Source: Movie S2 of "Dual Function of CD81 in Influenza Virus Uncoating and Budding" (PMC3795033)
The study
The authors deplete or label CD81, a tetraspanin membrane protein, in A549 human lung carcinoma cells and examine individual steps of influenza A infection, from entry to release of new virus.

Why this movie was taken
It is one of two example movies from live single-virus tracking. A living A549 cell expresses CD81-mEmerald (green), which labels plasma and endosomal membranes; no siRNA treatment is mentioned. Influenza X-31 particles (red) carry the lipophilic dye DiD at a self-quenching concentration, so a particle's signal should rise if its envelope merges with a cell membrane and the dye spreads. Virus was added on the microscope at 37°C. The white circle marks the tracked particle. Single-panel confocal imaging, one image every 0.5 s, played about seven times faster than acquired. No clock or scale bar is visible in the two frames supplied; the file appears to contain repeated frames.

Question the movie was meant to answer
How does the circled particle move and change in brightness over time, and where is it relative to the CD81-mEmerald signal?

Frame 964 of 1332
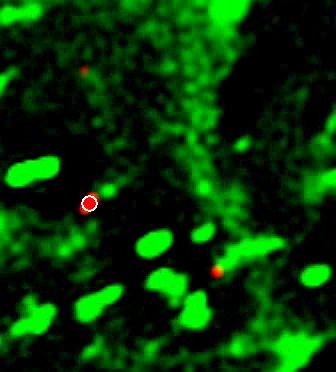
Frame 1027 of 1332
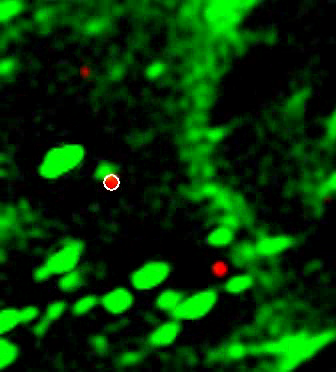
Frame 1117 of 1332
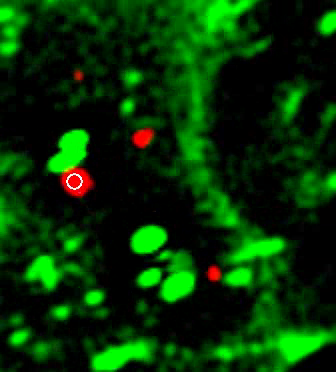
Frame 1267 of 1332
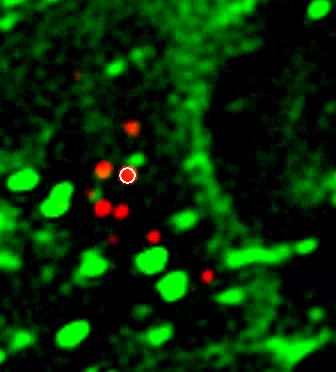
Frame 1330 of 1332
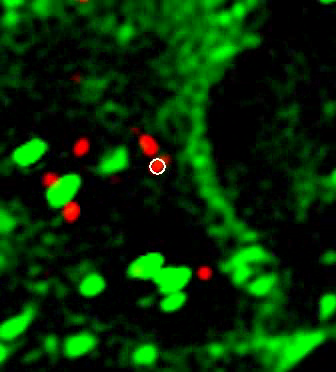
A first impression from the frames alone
One DiD compartment becomes a chain, then about half a dozen bright carriers: tubulation, or breakup of a multi-virus compartment. Frames: one broad spot becomes lobed, sends out a thread (1237) and breaks into compact spots in a chain by 1252-1254. At 1267-1330 several separate spots remain, many looking as bright as the never-fused edge virus. Knowledge: viral lipid dye can be sorted through endosomal tubules. Inference: the dye budget is the puzzle. Either dequenching was large enough for one virus's dye to fill several bright carriers, or several virions had gathered in one compartment and then dispersed. Display saturation prevents a decision.

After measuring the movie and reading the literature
Fused virus dye splits into moving spots
In one movie, a compartment lit up by dye from a fused influenza particle splits into several moving dye-bearing spots, four of which can be traced directly to it, and the paper's own brightness trace suggests that one virus could supply enough signal.

When influenza merges with an endosome, self-quenched dye in its envelope spreads and brightens. The first reader saw a bright compartment break up late in Movie S2 and asked whether one virus could hold enough dye. The decisive test, a second viral label that cannot transfer, does not exist for this movie, so virion number and mechanism remain untested.

The breakup itself is visible in one compartment of one cell. A round spot at frame 1225 becomes lobed and is a cluster of separate spots by 1249-1255. I asked where new spots first appear. At frames 1225-1264, 7 of 10 arise beside red already present, against 11% for random positions, and all 4 that last at least three samples do so. Before fusion, at 850-1040, 0 of 2 do. So four lasting offspring are traceable to existing material.

The claim should not be stretched to every spot. After 1264 only 6 of 22 new spots arise beside existing red and 9 are isolated, including 3 of 9 lasting ones. Some may have come from other planes. Splitting also began earlier than the first reader stated, with a satellite leaving at 1081-1096 and others leaving and apparently re-merging up to 1126.

The dye puzzle weakens on reading the paper's figure. The tracked signal rises from 200-400 units to about 3300 in one dominant step and peaks near 4800. Matching figure panels to frames puts the breakup at about 450-458 s, when the signal falls from about 2600 to 1300. That pool is several times an unfused particle, so several virions are not required, though they are not excluded. The movie cannot settle it, because 24-41% of red pixels are clipped.

Movie S1, the only other movie, supports this weakly. Satellites are seen beside the fused compartment, but only 8 of 22 new spots at 1300-1383 arise beside existing red (random 14%) and 1 of 4 lasting ones; the parent stays large.

Offspring in S2 show no CD81 enrichment. Tubular sorting rests on one thread in one sampled frame.

Figure 3D shows the chain at 454 s and plots the loss, without discussion in the passages found. The nearest paper opened reports VSV matrix protein spreading over endosomes after fusion and moving to recycling endosomes. What remains new is a single, partly traceable splitting of an influenza-fused compartment, most simply explained by ordinary endosome fission. Whether fusion causes it is untested.

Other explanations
1) Several virions gathered, fused and dispersed: about 0.2. For: signal wavered between about 100 and 600 at 350-400 s, the circled spot looked double at 940 and 961, and a second rise at about 425-435 s. Against: one dominant step; the second rise coincides with apparent re-merging at 1114-1130; the bright upper particle left at the top edge at 898-907 and was not seen to join. Cannot be tested without a second viral label.
2) Spots arriving from other planes or places. As the account of the breakup itself: about 0.1, because 7 of 10 births, and 4 of 4 lasting ones, are beside existing red against 11% by chance. As a contribution to the late count: likely, since 9 of 22 births, 3 of 9 lasting, are more than 15 px away.
3) Selective tubular sorting of viral lipid: about 0.15, a sub-mechanism of the best explanation. For: one thin process at 1237. Against: one sampled frame, could be a moving vesicle; no coat marker.
4) Clipping or compression artefact: under 0.02 for the splitting, but it invalidates the brightness comparison.

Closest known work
Nearest: PMC2904772 (opened by passages). VSV matrix protein spreads over the endosomal membrane after fusion, stays on membranes and later reaches recycling endosomes. Same: post-fusion envelope-associated material carried on by endosomal traffic. Differs: another virus, a protein label, slower, no single-compartment breakup in the passages read. What is left as new is only the frame-by-frame splitting of one influenza-fused compartment within about a minute.
PMC3974867 (opened by passages): single-influenza DiD dequenching in A549 with a second surface label; no breakup in the passages read.
PMC6347298 (opened by passages): influenza SP-DiI18 dequenching with a second label; same limit.
PMC10510587 (opened by passages): DiD stays punctate after endosomal fusion of HIV-1.
PMC2592694 (opened by passages): a dengue particle in a Rab7-rich domain that pinched off; endosome fission, not dye dispersal.

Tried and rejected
Touching prior red as proof of common origin (51 of 58): downgraded, because spots touch their own past positions; replaced by the birth test. That test supports the breakup window but not all later spots, nor a strong repeat in Movie S1. Circled area as brightness: rejected, the ring supplies about 209 px. Summed displayed red as dye conservation: rejected, 24-41% of pixels clipped. Offspring as CD81 vesicles: no enrichment. Upper particle joining the compartment: it exits at the top. Movie spanning the full trace: rejected, panels fit 0.25 s per frame with frame 1 at about 143 s. Movie S1 pre-fusion counts of up to 4: inspected; mostly distant separate particles, plus faint fragments at 1060-1069.

